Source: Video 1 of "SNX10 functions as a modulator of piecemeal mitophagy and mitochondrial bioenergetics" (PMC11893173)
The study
The authors examine the cellular role of SNX10, a small protein with a PX domain that binds the lipid PtdIns3P. They use human U2OS cells and zebrafish larvae, and study endosomal trafficking and the turnover of mitochondrial proteins.

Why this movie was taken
It is live imaging of SNX10 together with mitochondria. U2OS cells with stable, inducible expression of wild-type SNX10-EGFP (green) were given doxycycline for 24 h to switch on expression, then MitoTracker Red (mitochondrial dye, shown in magenta) for 30 min before imaging. No mitophagy-inducing drug is mentioned for this movie. Single merged two-colour panel; spinning disk confocal according to the general methods. The caption states one frame every 500 ms for 2 min, played at 6 frames per second; however, the file has about 95 frames and the printed clock runs from 00:00 to 01:34 (apparently min:s, about 1 s per frame), so the true interval is uncertain. Scale bar 10 µm.

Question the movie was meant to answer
How are the SNX10-EGFP signal and the mitochondria arranged relative to each other, and how does this change over time, if at all?

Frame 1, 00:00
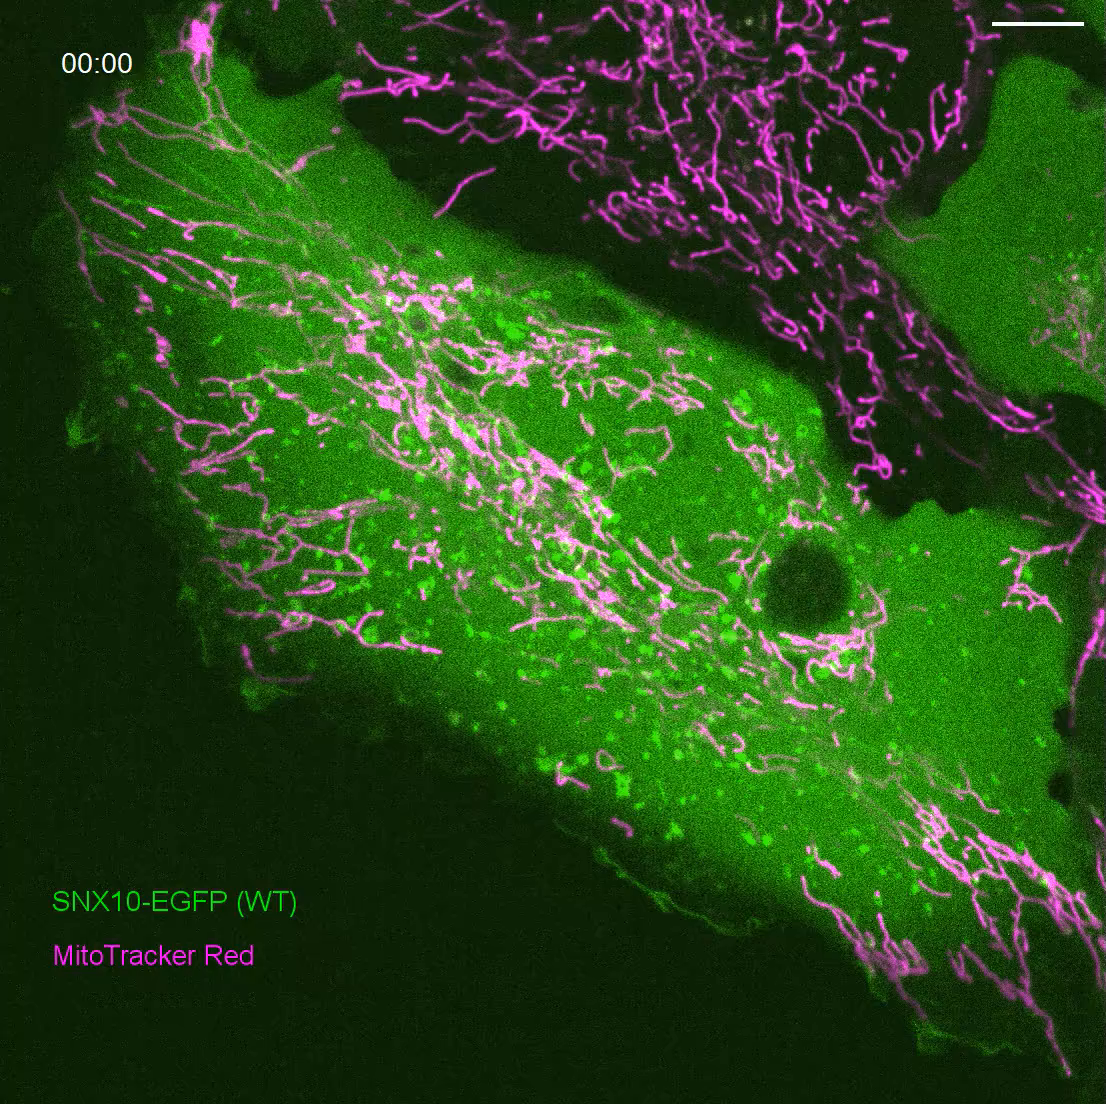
These U2OS cells contain two organelle systems that share microtubule tracks: endosomes, which sort internalised cargo, and mitochondria. In other work, SNX10's PX domain docks it onto PtdIns3P, a lipid made mainly on early endosomes by the kinase VPS34. The movie asks whether SNX10 vesicles meet mitochondria, and whether those meetings last, move or transfer material.

In the central cell, SNX10-EGFP is split between a large soluble pool and many puncta, mostly around a micrometre or less, which are probably PtdIns3P-positive endosomes. The soluble pool also fills a smooth, mitochondria-poor area that is probably the nucleus; a fusion of about 50 kDa could enter it slowly. SNX10 does not coat the mitochondria. Its vesicles lie between and against them, but in such crowded cytoplasm some contacts must arise by chance, so persistence will be the test.

The mitochondria are long, sometimes branched tubules, dense in the cell centre and reaching into the cell's ends. Their dye uptake suggests they are polarised, with no widespread fragmentation. A neighbour without detectable SNX10-EGFP has a similar network, so expression has not grossly disrupted it. A round compartment about 9 µm wide excludes both markers and has mitochondria bent around it; it is probably a swollen vacuole, which SNX10 overexpression is known to induce.

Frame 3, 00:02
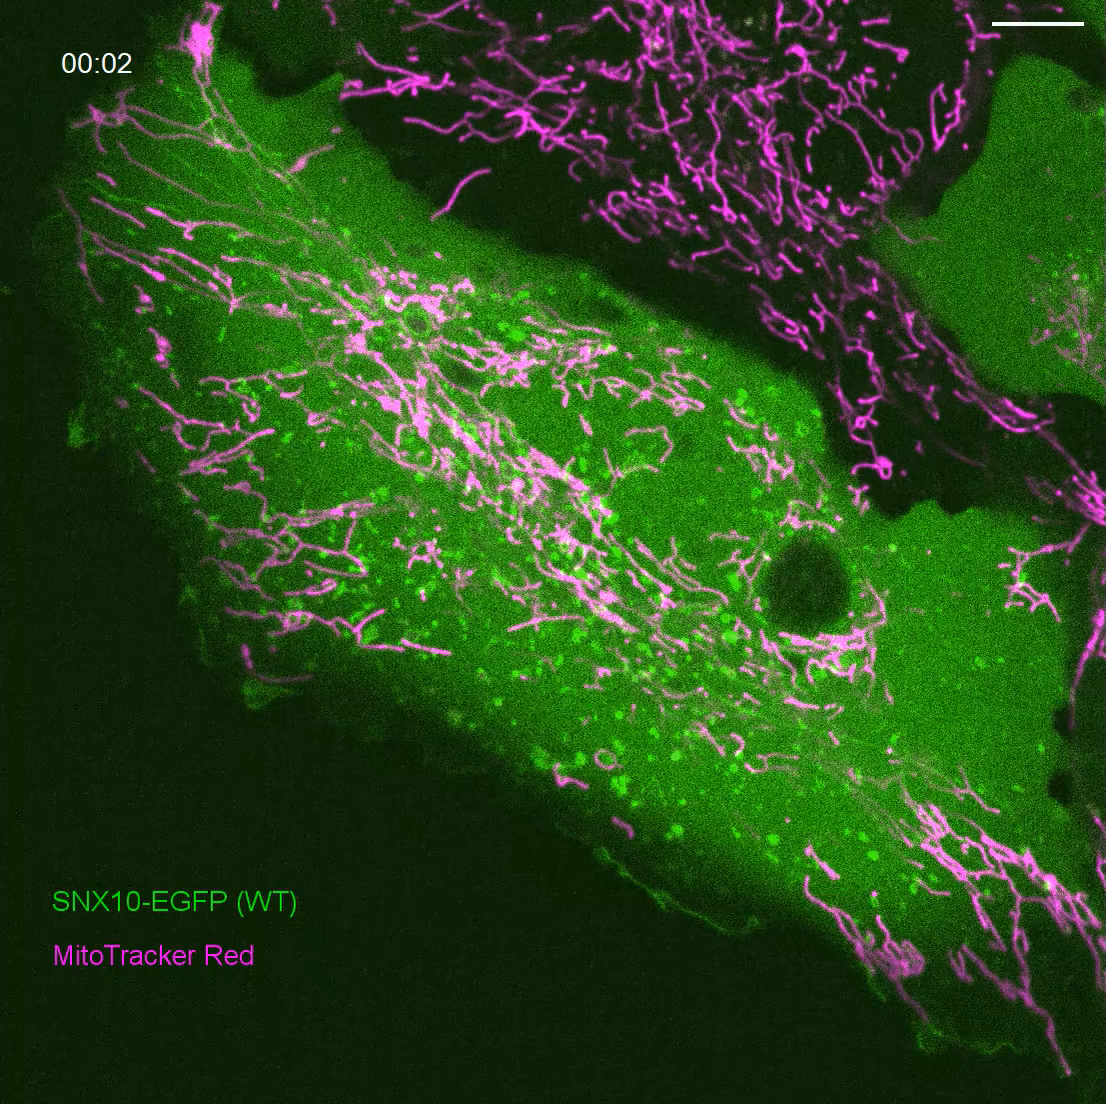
SNX10 vesicles and mitochondria are already moving on different timescales. Over these two clock seconds many small SNX10-EGFP puncta in the cell's lower half shift by about a micrometre or less, and the pattern of puncta there is rearranged. The mitochondrial network keeps almost the same layout. Short endosome movements like these probably mix motor-driven steps with jostling in the cytoplasm, and single vesicles cannot be followed with confidence at this spacing. One mitochondrion in the left part of the cell does advance its free tip by roughly a micrometre, a speed that fits pulling along microtubules.

Some neighbours do stay together: a larger SNX10 punctum remains beside the mitochondria next to the vacuole, and a vesicle cluster near the cell margin stays close to a ring-shaped mitochondrion while its own outline changes. Two seconds is too short to tell tethering from slow crowding, and no transfer of mitochondrial dye into vesicles is evident. The vacuole has not visibly changed.

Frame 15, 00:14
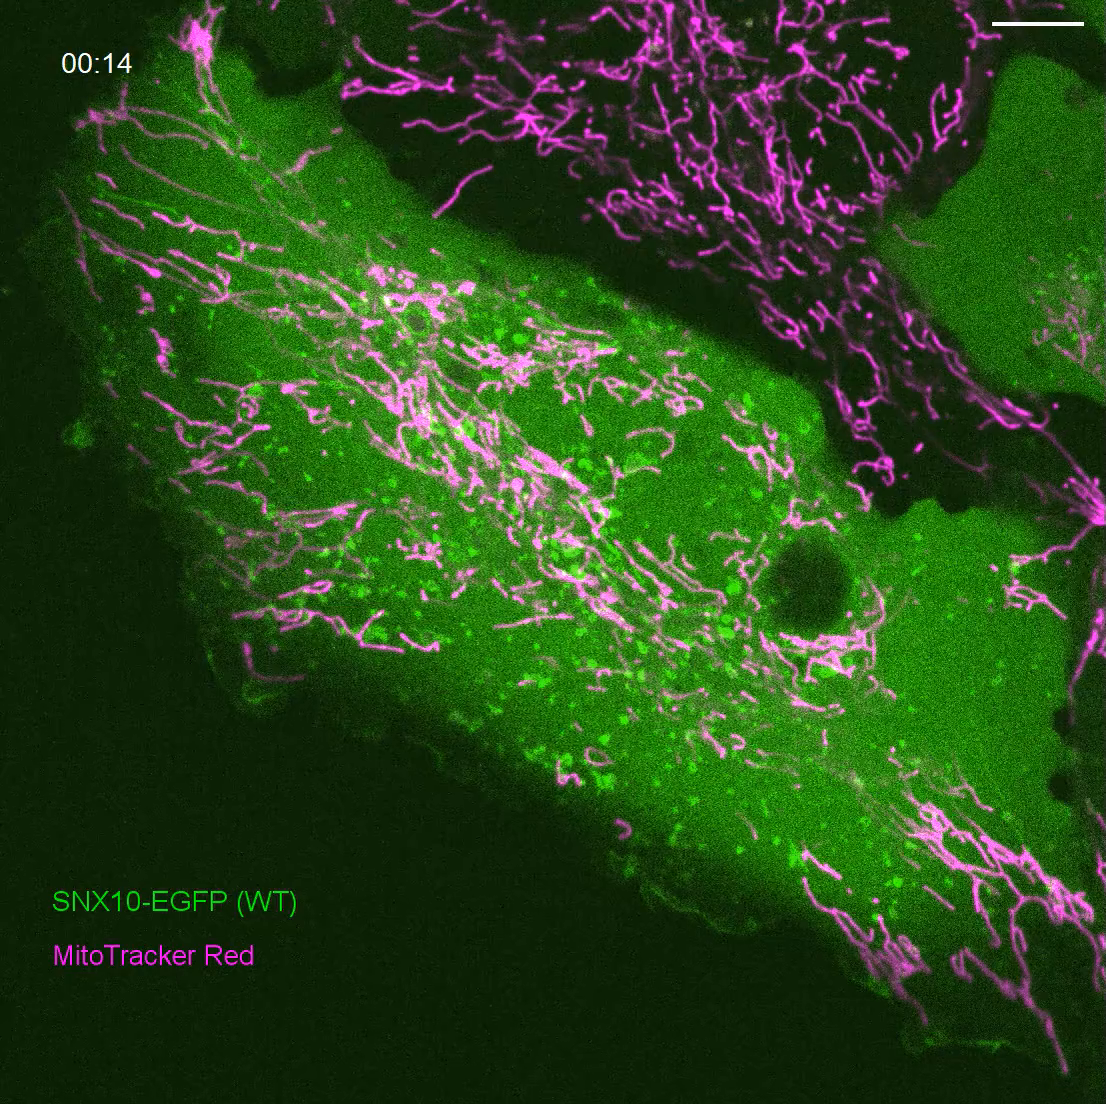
Over these 12 clock seconds the mitochondria bend, slide and retract locally while the network as a whole holds. Near the lower margin a short rod bends into a hook and its neighbour folds more tightly around an SNX10 vesicle. At the lower left, the tip that had advanced proves to belong to a separate short mitochondrion: by 00:08 a gap parts it from the long branched tubule beside it, and it then draws back about a micrometre. A tubule near the cell centre slides a similar distance. This fits motor pulling and cytoskeletal forces on flexible tubules. In crowded regions, apparent breaks or joins could be overlap or focus changes.

Small SNX10 vesicles keep rearranging, but some pairings last. The vesicle cluster still abuts the ring-shaped mitochondrion as both shift, and another vesicle stays in the fork of the long branched tubule. Over the probable nucleus, the SNX10 signal cupped by the hooked mitochondrion resolves into a rim around a dimmer centre, about 2–2.5 µm across. SNX10 is therefore probably on the limiting membrane of an enlarged endosome there, lying between the hook and a branched mitochondrion. These pairings outlast a passing collision, though shared cytoplasmic movement or confinement could explain them without a tether. No dye transfer is evident, and the vacuole is unchanged.

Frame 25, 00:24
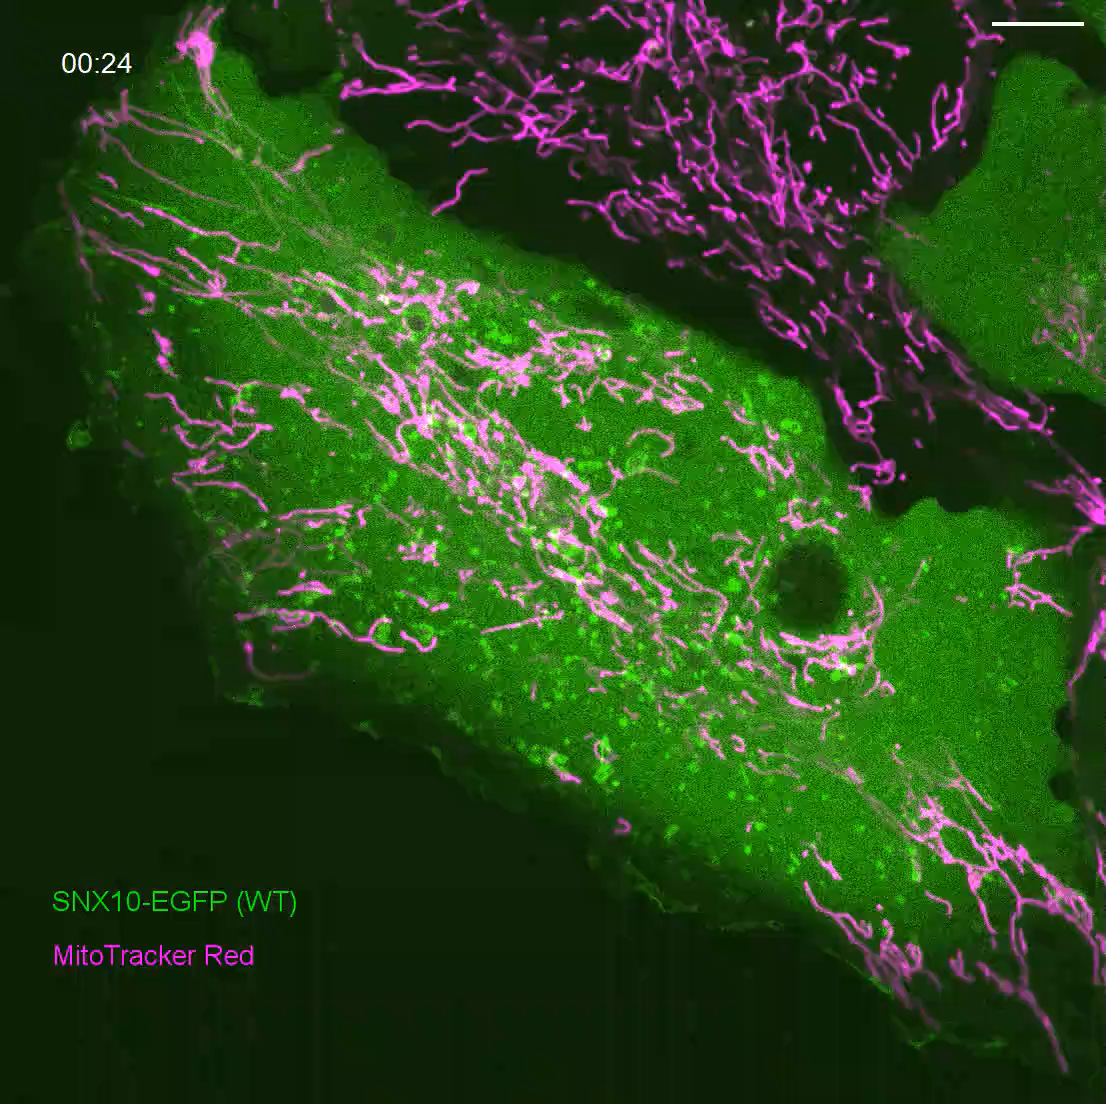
The SNX10 vesicles and mitochondria near the lower margin are now packed more closely. From about 00:18 the ring-shaped mitochondrion flattens into a narrower loop, still closed at 00:24, while its total MitoTracker signal stays about the same. Its SNX10 cluster remains against one side, and a second SNX10 vesicle from the other side now lies over the loop's edge. The pairing has therefore survived a shape change, which fits a tether or shared confinement. A loop tilting in the focal plane would look similar, so this does not show engulfment or dye transfer.

Elsewhere, mitochondria mainly bend. At the lower left, the short separate mitochondrion curls into a U beside the forked end of the long tubule. SNX10 signal lies in both curves, and the vesicle in the fork has been there since the start. A tubule beside the vacuole hooks its end. Compressive or pulling forces from motors and the cytoskeleton probably cause this buckling. Over the probable nucleus, the SNX10-rimmed compartment still sits between the hooked and branched mitochondria, and a small SNX10–MitoTracker overlap has appeared beside the vacuole since about 00:16. The network's layout and the vacuole hold steady.

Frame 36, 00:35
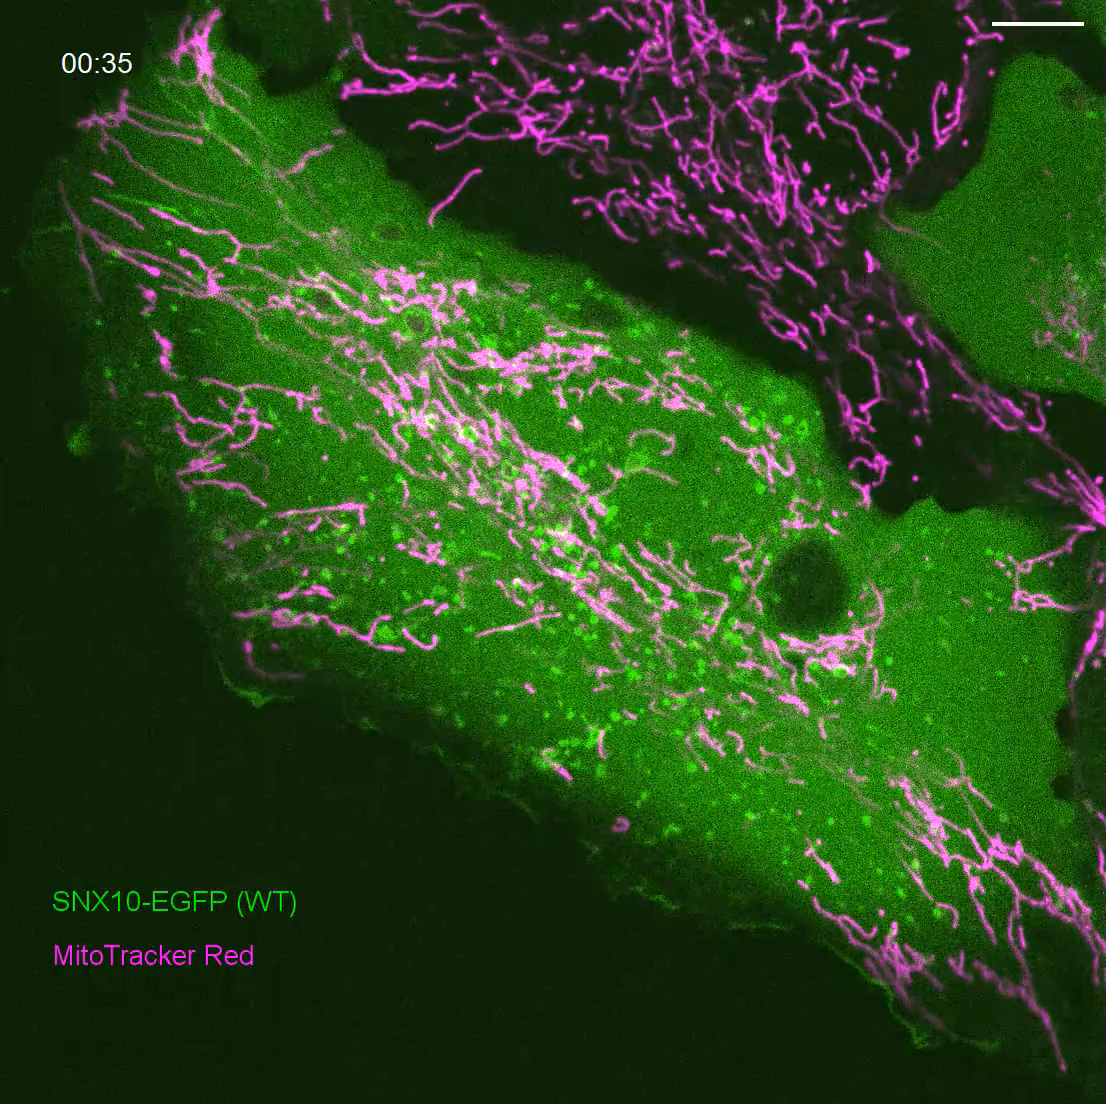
The SNX10 cluster beside the folded loop splits but does not let go. Until about 00:31 it lies against the flattening loop, which then looks like a straight rod. Around 00:33 the cluster divides: the larger part slides along the rod and still touches its side at 00:35, while a small patch stays near the opposite end. The rod remains 3–4 µm long with nearly unchanged total MitoTracker signal. This fits a loop that has collapsed or turned edge-on; a ring opened out would be nearly twice as long. The contact has now lasted tens of clock seconds, through vesicle rearrangement, and nothing suggests the mitochondrion was engulfed.

The neighbouring hooked mitochondrion keeps SNX10 vesicles in and around its bend throughout, so it is the steadier partner. At the lower left, the short U-shaped mitochondrion stays clearly apart from the long forked tubule, which still holds its SNX10 vesicle. The SNX10-rimmed compartment over the probable nucleus persists, now resting mainly against the branched mitochondrion. Elsewhere small vesicles keep reshuffling through a largely stable network, and the vacuole is unchanged.

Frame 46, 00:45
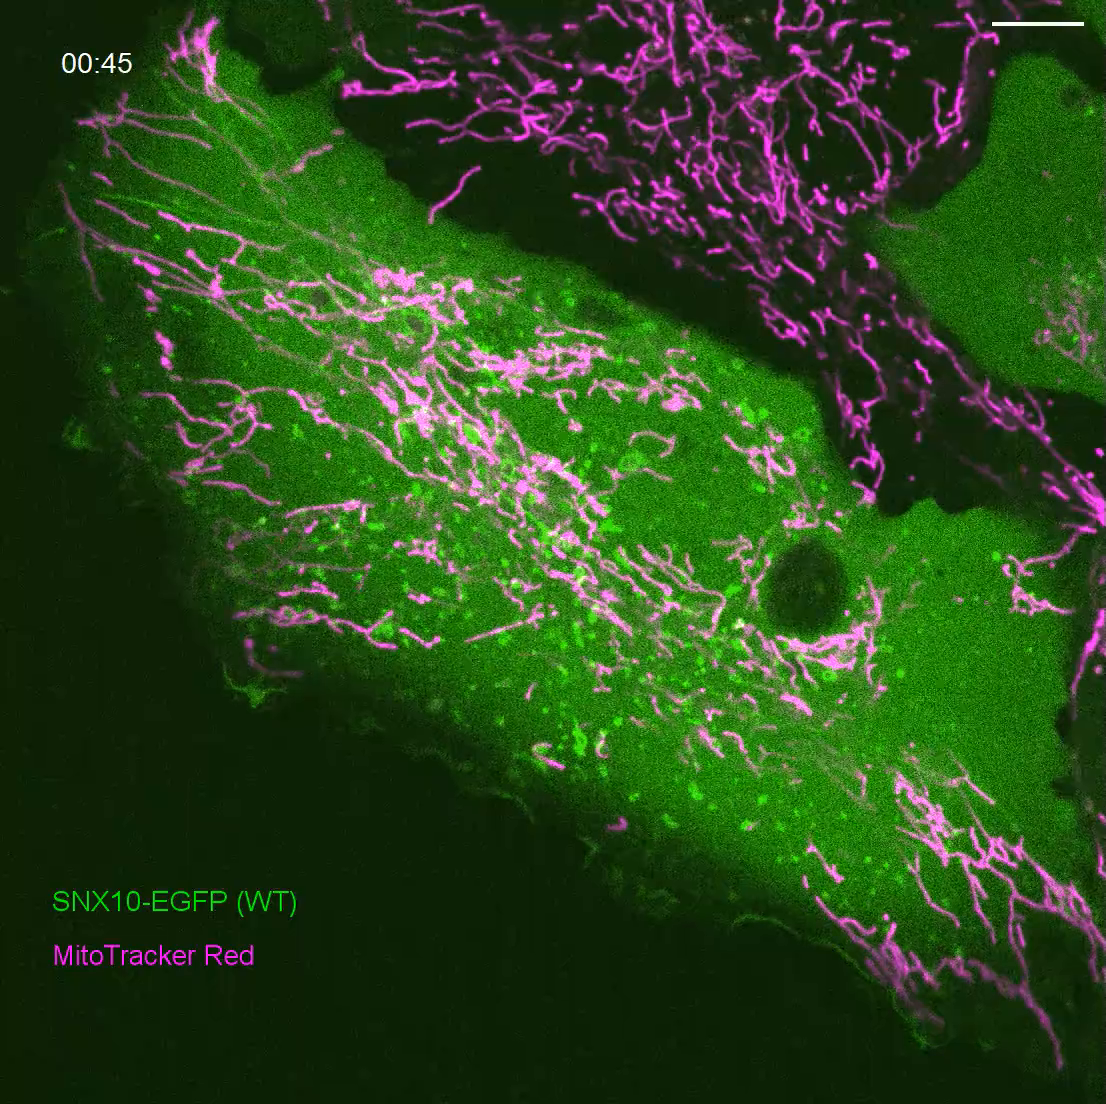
An SNX10 cluster first presses against the upright mitochondrial rod near the lower margin, then leaves it. By 00:37–00:39 a compact cluster of about 4 µm² lies flush along the rod's side; from about 00:41 it moves away, and by 00:45 roughly a micrometre of cytoplasm separates them. It keeps almost the same area, so it moved as a group rather than dispersing. Motor transport could carry it, though drift of a confined cluster is also possible. Meanwhile the rod's lower end opens into a small loop by 00:44, consistent with a folded or edge-on loop reopening. Smaller SNX10 patches stay at its ends, and the neighbouring mitochondrion hooks further around its own SNX10 vesicle.

The small overlapping SNX10–MitoTracker spot beside the vacuole is brightest at about 00:42–00:45. It is a candidate for mitochondrial material in a vesicle, but a vesicle lying against a mitochondrial tip is equally plausible, and no budding is seen.

The U-shaped mitochondrion at the lower left straightens and stays apart from the long forked tubule. A straight tubule in the central cytoplasm slides about a micrometre, while the SNX10-rimmed compartment over the probable nucleus persists.

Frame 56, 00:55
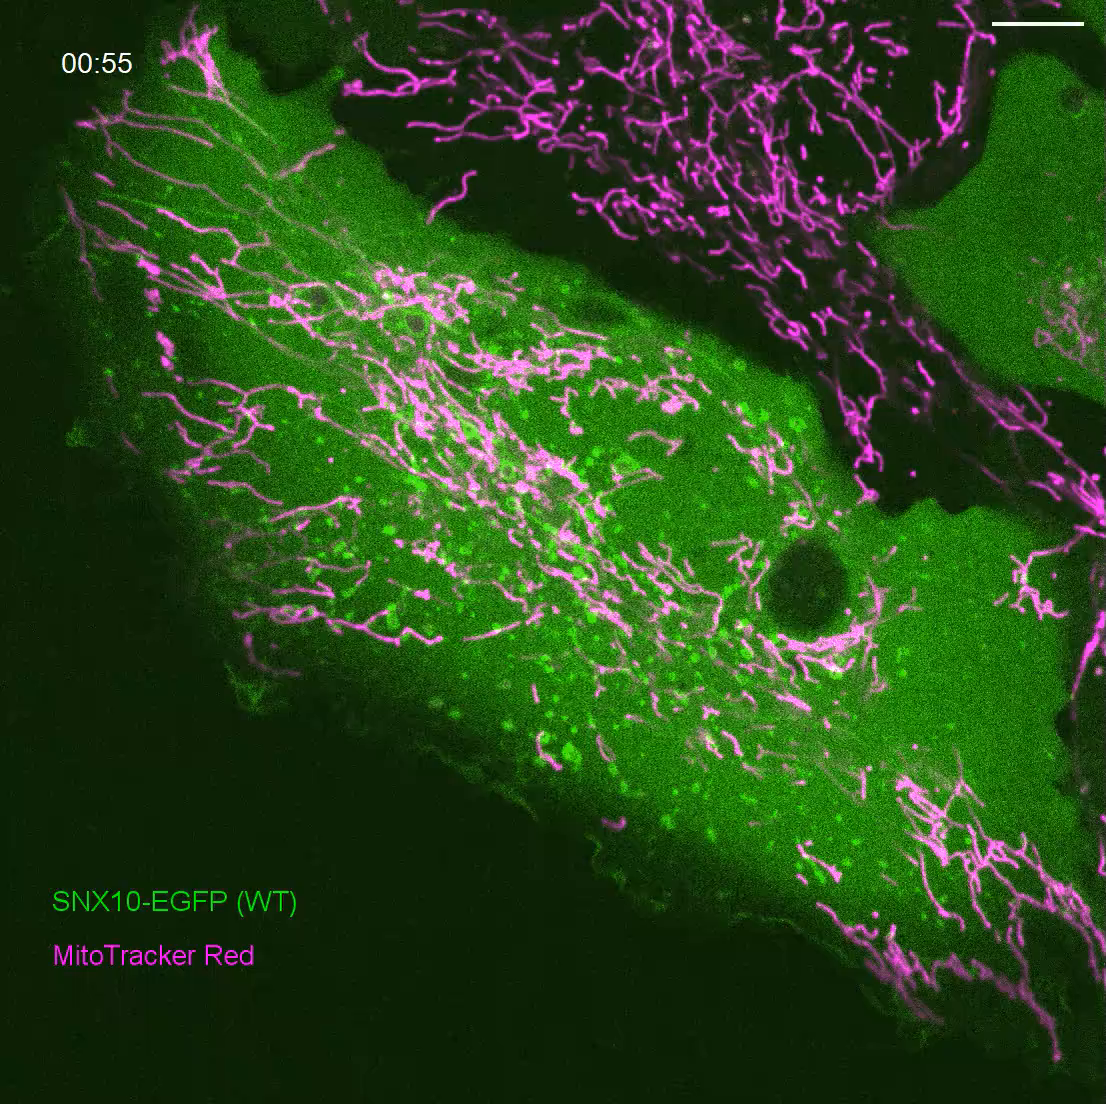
An SNX10 vesicle cluster changes mitochondrial partners near the lower margin. The cluster that left the upright rod crosses the gap as one group, reaches the tail of the neighbouring hooked mitochondrion at about 00:52–00:54 and is still beside it at 00:55. Its area stays near 4–5 µm² on the way, so this is more probably movement of one cluster than dispersal and re-formation. The hook starts to straighten while its older SNX10 vesicle stays in the bend. The former rod now shows as a narrow closed loop, capped by an SNX10 patch until about 00:53.

The overlapping spot beside the vacuole persists to 00:55, with an SNX10 vesicle beside the mitochondrial tip, which favours side-by-side docking or superposition over uptake. In the central cytoplasm a thin SNX10 strand pulls out from a cluster at about 00:49–00:52, lies free, and shortens into a compact body by 00:53–00:55. It is probably an endosomal tubule that detached and recoiled, or one that turned end-on.

At the lower left, the ends of the short mitochondrion and the long forked tubule come into contact by 00:55. Over the probable nucleus the hooked mitochondrion opens into a shallower arc, while the SNX10-rimmed compartment stays beside the branched one. The wider network and vacuole hold steady.

